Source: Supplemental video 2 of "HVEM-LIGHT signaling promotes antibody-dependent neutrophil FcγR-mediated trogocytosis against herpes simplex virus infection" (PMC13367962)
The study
The authors ask which immune cells act on antibody-coated, HSV-infected cells, by what mechanism, and whether the receptor HVEM has a part in it. They use knockout mice and mouse and human cell assays.

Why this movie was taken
It is one of three matching movies, with neutrophils from wild-type, Hvem-/- or FcγRIV-/- mice; this one uses Hvem-/- neutrophils. The targets are HSV-2-infected Vero cells (monkey kidney line), detached and in suspension, coated with immune serum from mice given the ΔgD-2 vaccine. Only the targets were dyed: DiI marks membranes (shown green) and calcein-AM the cytoplasm (shown red; a cell that dies loses it). No dye was added to the neutrophils. The grey background appears to be transmitted light. Target:neutrophil ratio 1:5. Single panel, 20× objective, one frame per 30 s, starting 15 min after mixing; 270 frames, about 135 min. No clock or scale bar is visible in the frames supplied.

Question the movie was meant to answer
What happens to the target cells' membrane dye and cytoplasmic dye over time in the presence of Hvem-/- neutrophils?

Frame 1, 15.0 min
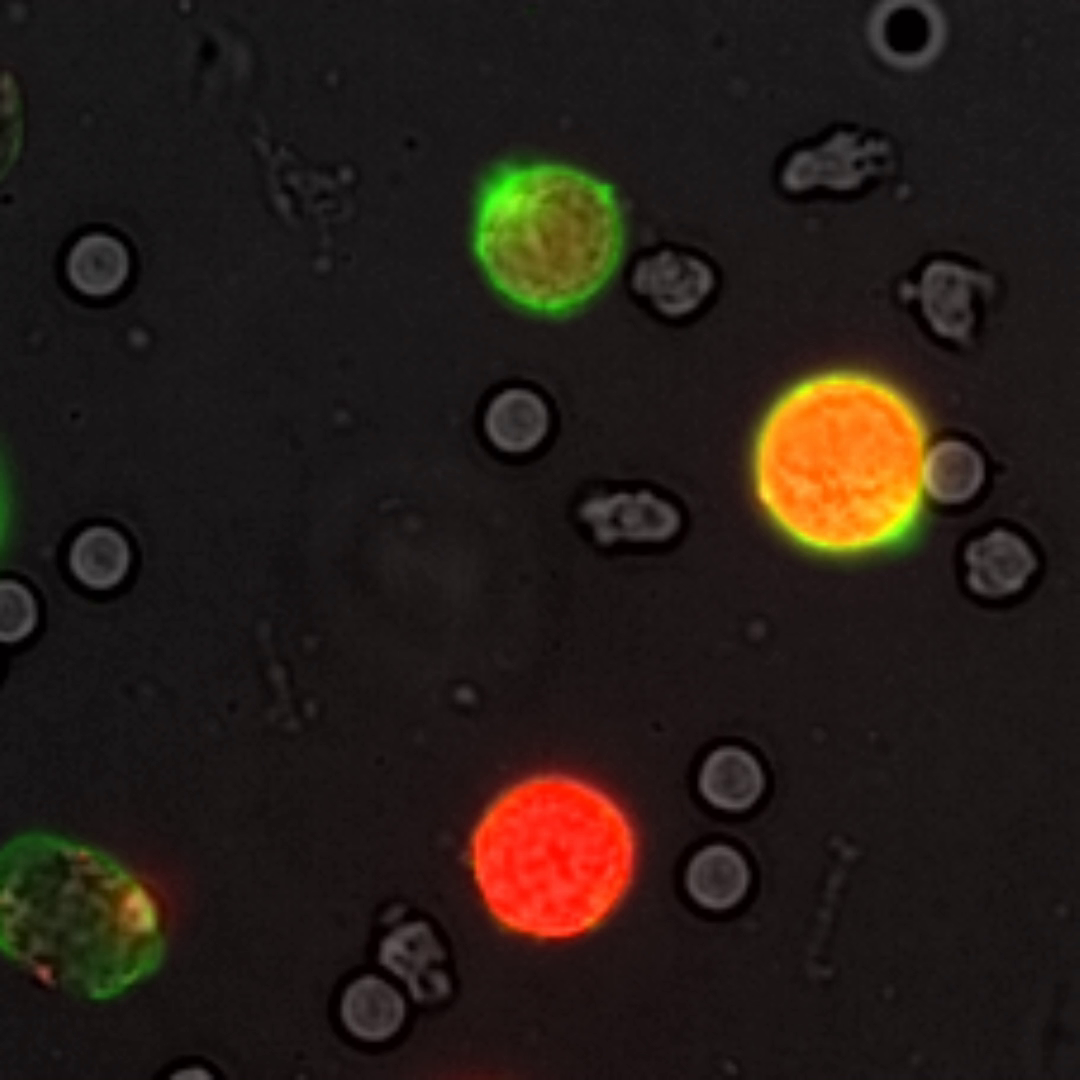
These Vero cells, infected with HSV-2, should carry viral glycoproteins on their surface, coated here with IgG from ΔgD-2 immune serum. Neutrophils normally read such a coat through Fcγ receptors, which for mouse IgG include FcγRIV. Receptor clustering drives adhesion and spreading, and in other systems neutrophils then nibble membrane from the target (trogocytosis), sometimes until it lyses. These neutrophils lack HVEM, a TNF-receptor family member that also binds HSV gD, so the movie tests whether attack proceeds without it. DiI appearing in the undyed neutrophils would report membrane uptake, and calcein loss would report a failing target membrane.

At 15 minutes the targets already differ. Two rounded cells are filled with calcein, so their membranes are intact; one has a strong DiI rim, the other little visible DiI. A third keeps DiI but holds weaker calcein, and a misshapen fourth has almost none and is probably dead. With no earlier frame, damage from infection, detachment or uneven loading is as plausible as killing.

Some small undyed cells are ruffled or elongated, as motile neutrophils are; the smooth round ones are probably unpolarised neutrophils, though red cells are possible. One touches the double-labelled target beside a DiI-rich patch, and a ruffled one lies next to the calcein-poor target, but neither has clearly acquired DiI.

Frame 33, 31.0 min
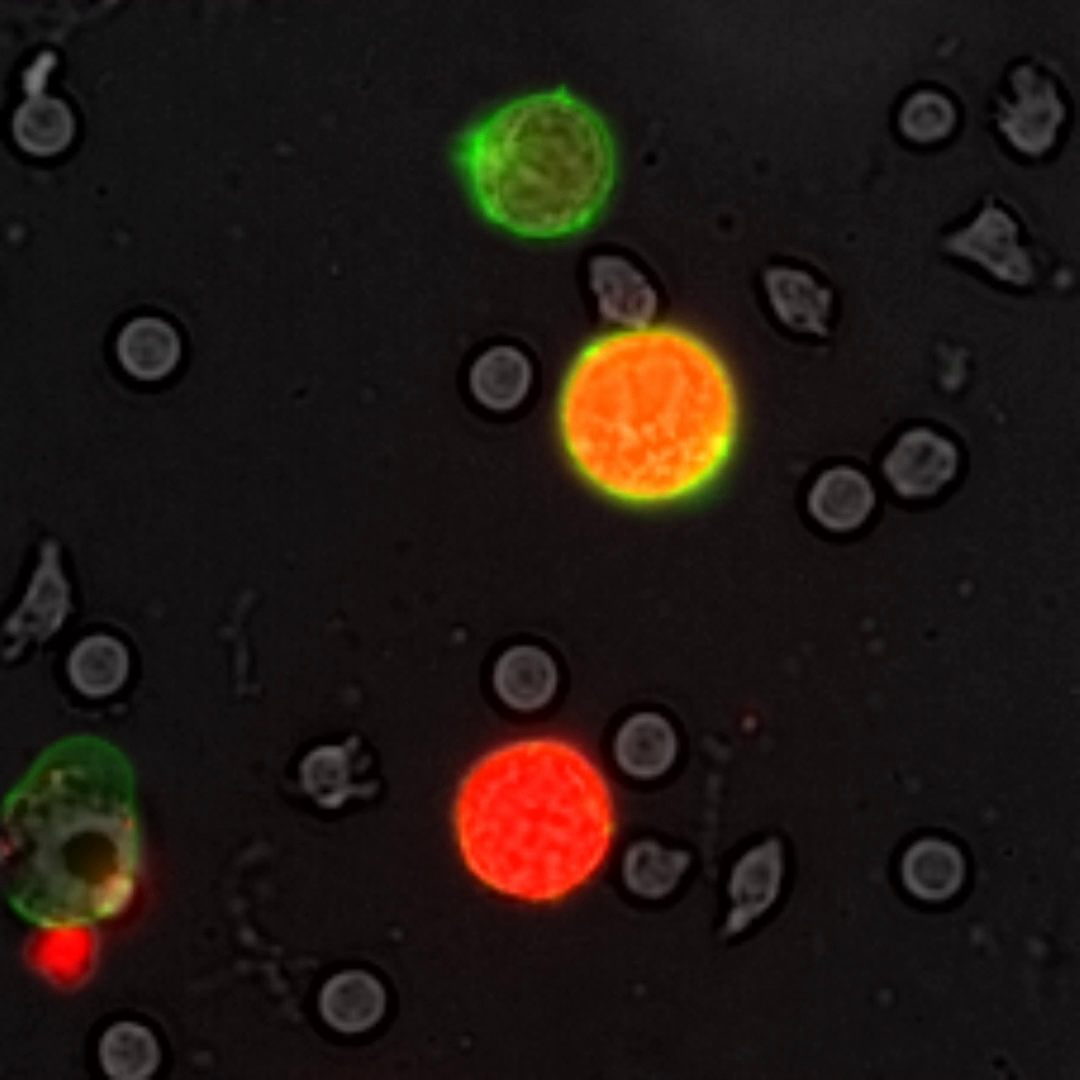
Neutrophils lacking HVEM can still polarise, crawl and contact the coated targets, but over these 16 minutes the contacts look like brief probing rather than committed attack. One neutrophil presses against the weakly calcein-filled, DiI-rich target at 17.5 min and has left by 20.5. Another meets the double-labelled target at 20.5 and flattens along it through 25.5, yet the target stays round and keeps its calcein and DiI rim. A neutrophil touching it at 31 min has a faint calcein-like tint, which could be slight uptake or glare from the bright target.

The weakly filled target is already leaking. Its interior calcein signal falls by about a third between 15 and 31 min while its DiI is nearly unchanged and the glow around the bright targets holds steady, so bleaching is unlikely. The fall is gradual and under way from the first minutes, which fits a failing infected or handled cell better than a wound from one brief contact.

The misshapen target swells a smooth DiI-lined bleb, as expected if its cortex no longer holds the membrane. A calcein-bright body at its edge sharpens from a blurred glow between 25 and 25.5 min, so it probably settled there as a sealed fragment from another focal plane. The smooth round cells stay round, and could be resting neutrophils or another blood cell.

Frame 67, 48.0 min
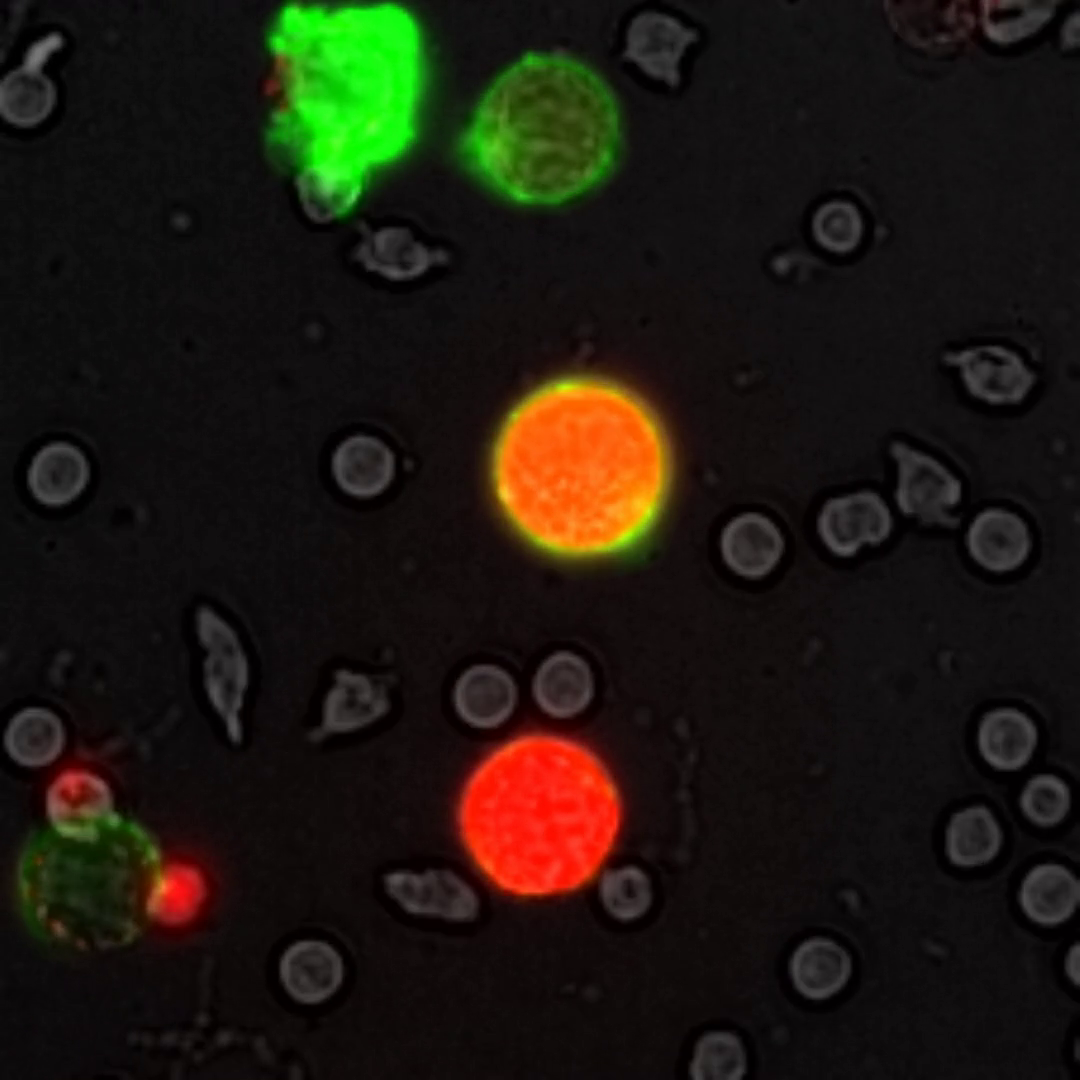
Contact alone still is not enough to breach an intact target. Neutrophils lacking HVEM work along the double-labelled target from 31 to 39.5 min, one extending a process onto it, but by 42.5 they are gone and it keeps its calcein and DiI rim. The neutrophils nearby afterward look undyed, so the faint tint noted at 31 min was probably glare. The calcein-only target holds steady. The weakly filled target keeps leaking with no neutrophil held on it, and has lost more than half of its starting calcein by 48 min.

Engagement looks more persistent on damaged material. A ragged, DiI-rich mass with almost no calcein, probably a dead target or membrane aggregate, drifts in by 34 min. Neutrophils reach it from 42.5, and at 48 one at its edge appears outlined by DiI, which could be membrane uptake or simple overlap.

At the misshapen target, a smooth round cell sits against the calcein-bright body from about 33 min, pulls off at 37, then elongates onto the target's own calcein- and DiI-rich rim patch and ruffles over it by 38. At least some smooth round cells are therefore probably resting neutrophils. The target rolls at the same moment and its bleb leaves view. By 48 the small cell holds a calcein spot inside its outline, apart from the larger body, so it may have engulfed a fragment of an already failing target.

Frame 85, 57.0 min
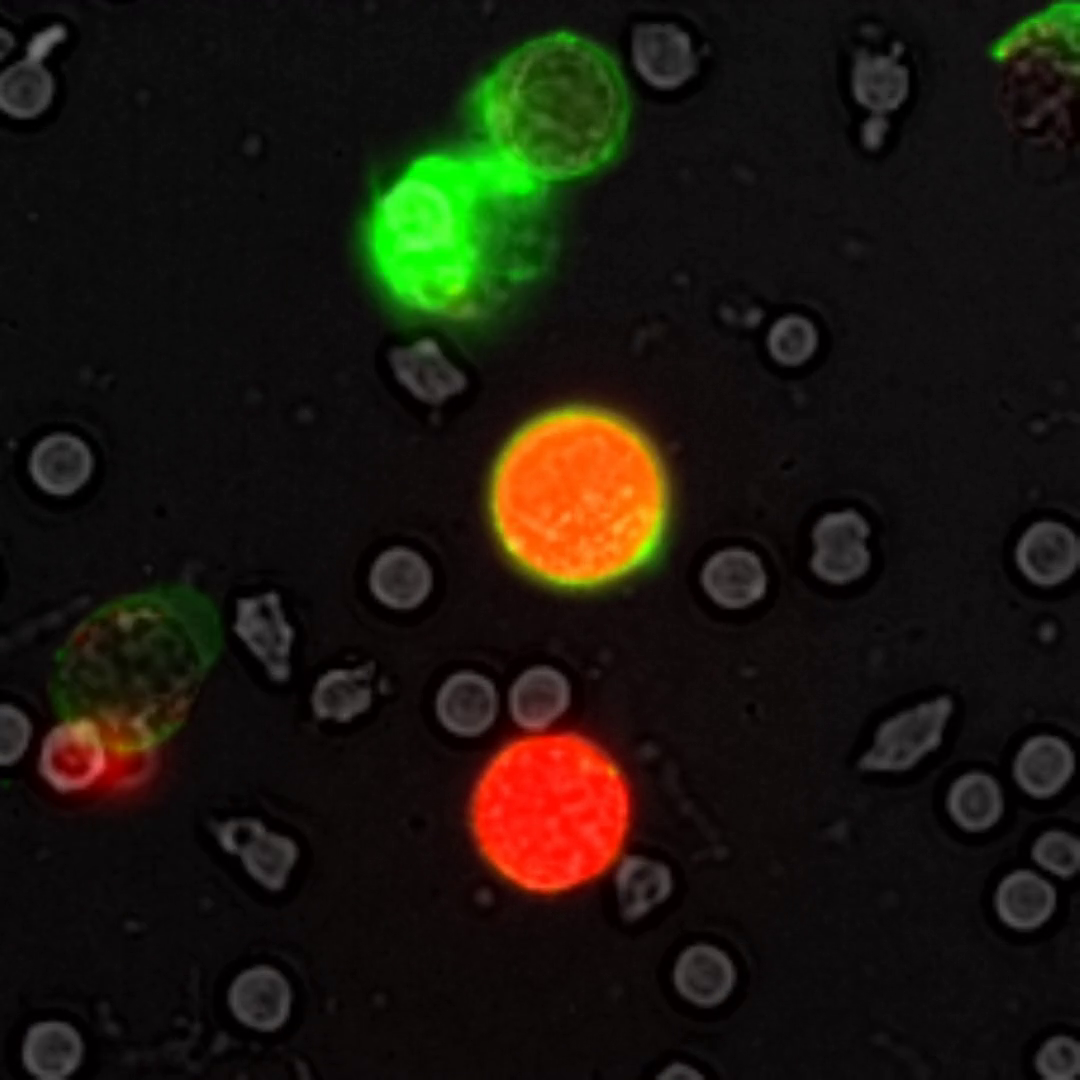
Neutrophils lacking HVEM still leave intact targets unbreached, even when they linger. One stays beside the calcein-only target throughout these nine minutes, changing shape as if probing, but the target keeps its calcein and the neutrophil remains undyed. The double-labelled target also keeps its calcein and DiI rim.

The firmest attachment is again to damaged material. A small cell, probably a neutrophil, stays stuck to the DiI-rich mass as it moves and turns, and by 57 min its round outline lies over the mass. DiI appears within that outline at 51 and 55.5 min, consistent with membrane uptake, but the overlapping mass could produce the same signal. The mass now also touches the weakly calcein-filled target, which is still round with a DiI rim but has lost about 70% of its starting calcein, so it is leaking rather than intact.

The misshapen target shifts and turns abruptly between 55.5 and 57 min, revealing a smooth DiI-lined bleb, so the earlier loss of the bleb from view was probably rotation, unless the bleb is new. Its attached small cell keeps calcein inside, separate from the larger calcein-bright body, favouring an engulfed, sealed fragment over passing overlap.

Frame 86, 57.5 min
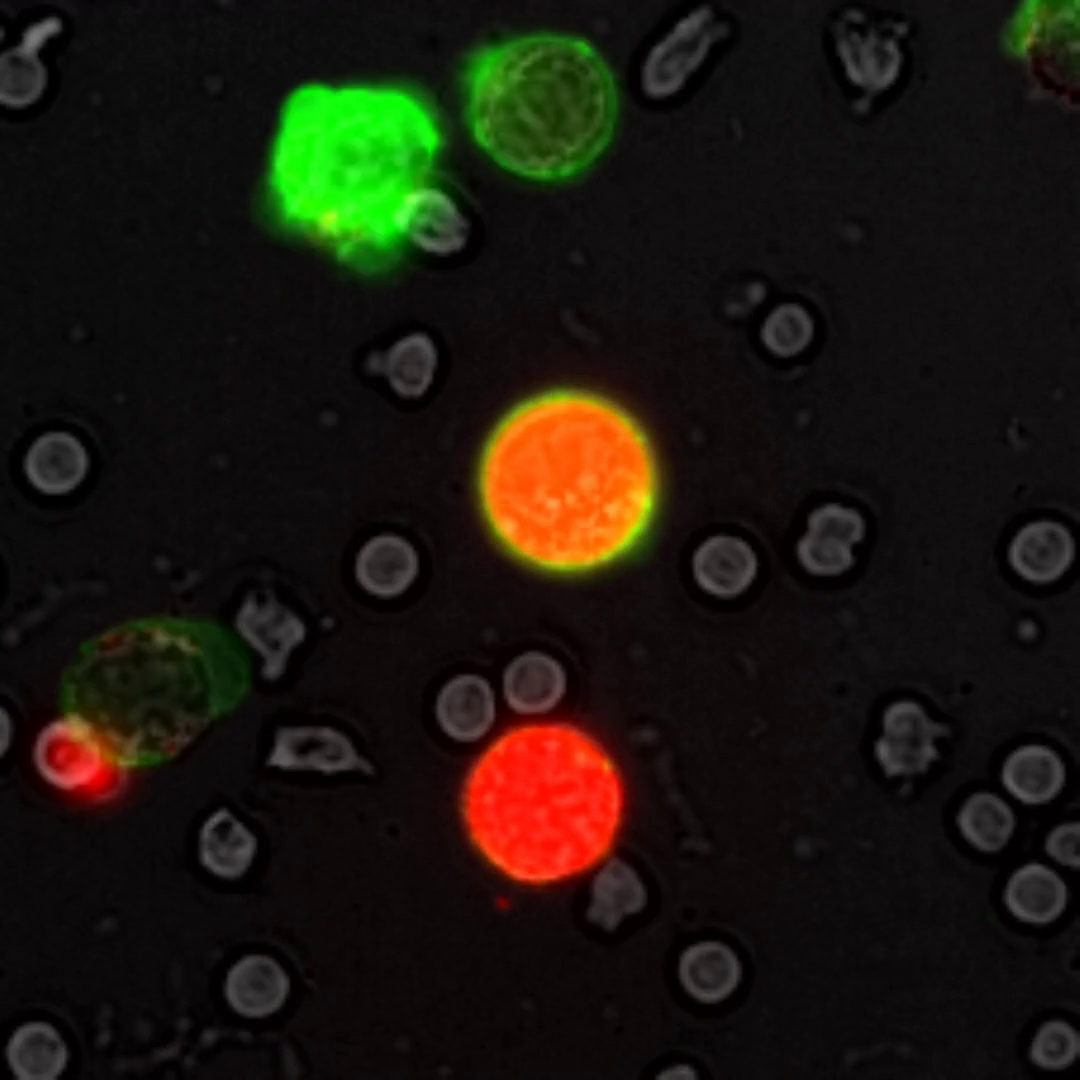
The DiI-rich mass breaks away from its neighbouring target and turns within 30 seconds, showing that the two were only loosely stuck. Other cells shift far less, so this is not whole-field drift. Release of a sticky contact is likely, and tugging by attached neutrophils is possible. The released target stays round with its DiI rim and weak interior signal, so the separation did not visibly rupture it.

The turn also helps test for uptake. A small cell, probably the neutrophil previously lying over the mass, now sits at its edge and looks undyed except where it overlaps the mass. If it is the same cell, the DiI within its outline at 51 to 57 min was mostly overlap rather than trogocytosis, though slight uptake could be missed.

The two bright calcein-filled targets remain intact, with a neutrophil still probing the calcein-only one. The small cell on the misshapen target keeps its calcein signal. The calcein-bright body next to it is probably the fragment that has sat at the target's edge throughout, now brought alongside by the turn, so it does not show engulfment in progress.

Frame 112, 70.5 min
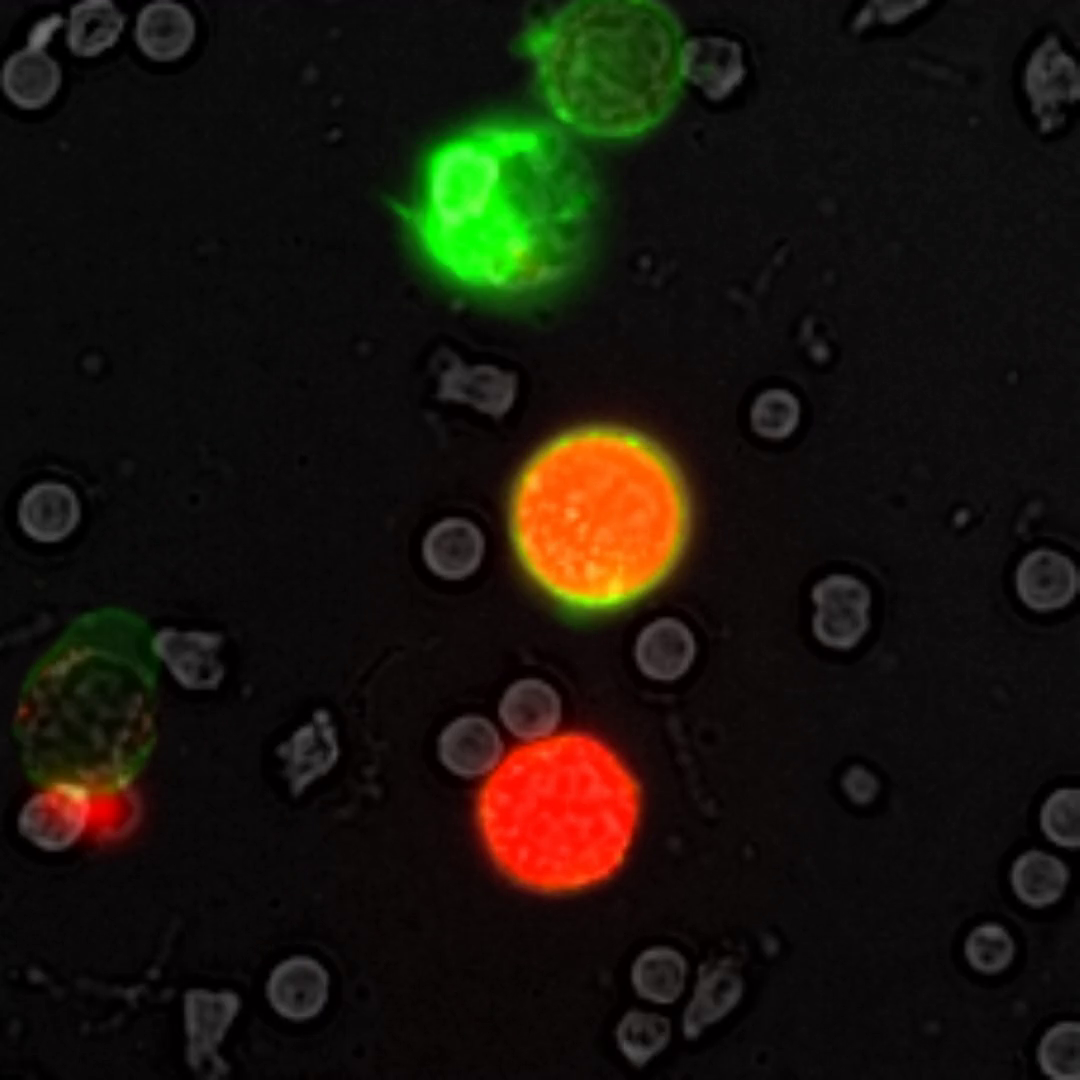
Neutrophils lacking HVEM keep making short contacts that leave intact targets unbreached. One crawls toward the double-labelled target, touches it at 68.5 min and is off it and undyed by 70.5, so its faint tint during contact was probably glare. The neutrophil probing the calcein-only target leaves by about 62 min, and both targets keep their calcein. Another settles against the weakly filled target from 66 min without visibly rupturing it, but it arrives late: by then that target has already lost about three quarters of its starting calcein.

The DiI-rich mass sticks to that target again, while its attached neutrophil changes shape at the edge, still largely undyed. By 70.5 min the mass has turned, exposing a dimmer, cell-like side, so it is probably a dead target with membrane heaped on one side. A small cell outlined by DiI now lies over the bright part, but overlap again prevents calling this uptake.

As the misshapen target turns, the larger calcein-bright fragment begins to separate from the attached small cell. The small cell still shows calcein on the side facing the target, so the fragment's departure does not count against uptake, although overlap remains possible at this angle.

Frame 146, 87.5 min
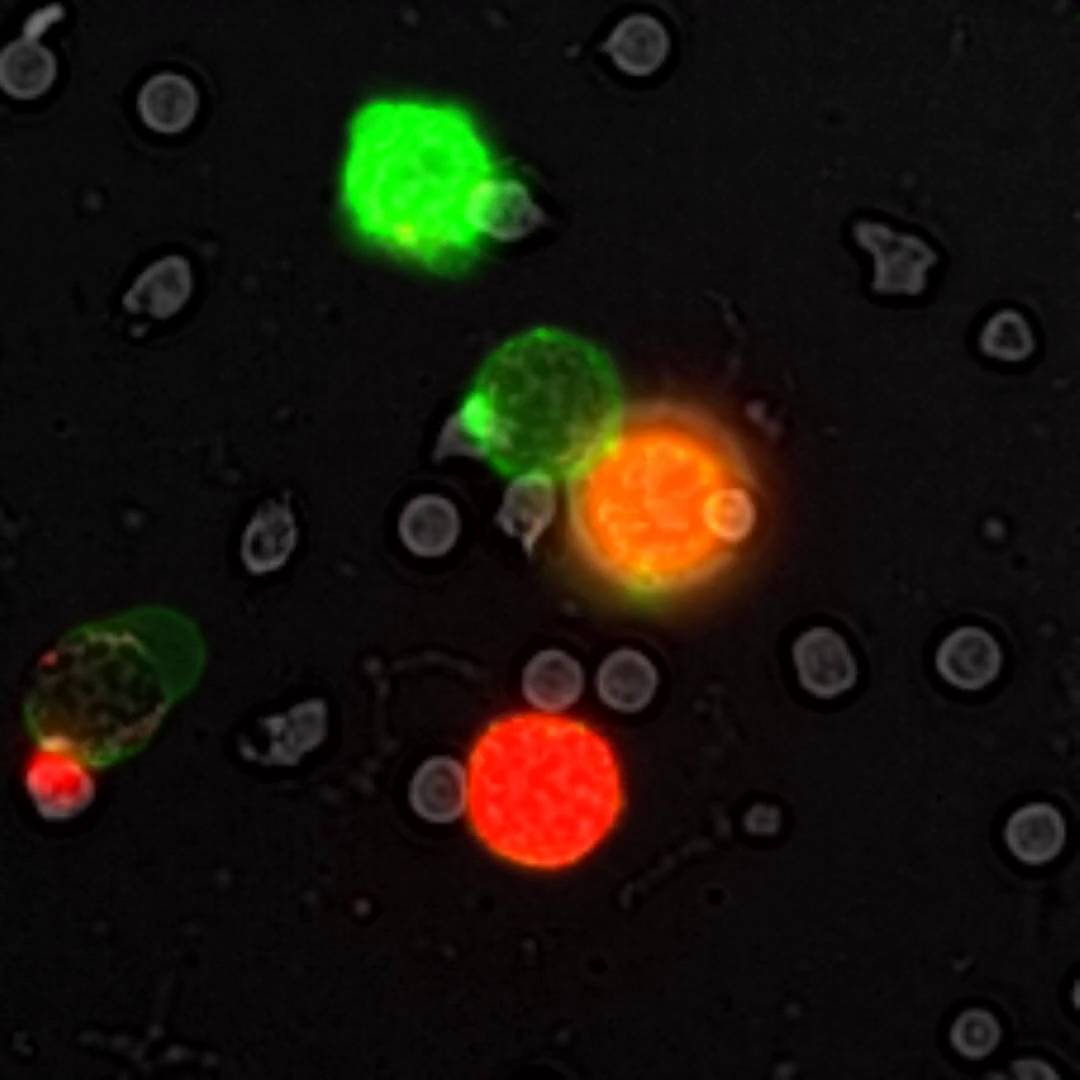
Neutrophils lacking HVEM can hold on to a target for longer than the brief probing I described earlier. One, probably the same cell, stays on the weakly filled target from 70.5 to 87.5 min, trailing a narrow tail as the target travels down to the double-labelled one. Adhesion or trapped debris could hold it there. The target remains round with its DiI rim, and its residual calcein signal barely changes during this hold. Most of its calcein had gone before this neutrophil attached, so the grip did not cause the leak; a failing target may instead be easier to hold. A second neutrophil lies beside its DiI-rich patch at 87.5 min, without clear uptake.

The double-labelled target keeps its calcein; its blurred rim at 87.5 min fits displacement out of focus as the other target abuts it. The calcein-only target also holds.

On the misshapen target, the attached small cell carries a calcein spot well inside its outline from 72.5 to 81.5 min, while the larger fragment stands clear of it. That favours engulfment of a sealed fragment, although a piece stuck on top would look the same. Another neutrophil touches the target's bleb from 72.5 to 75.5 min and does not rupture it.

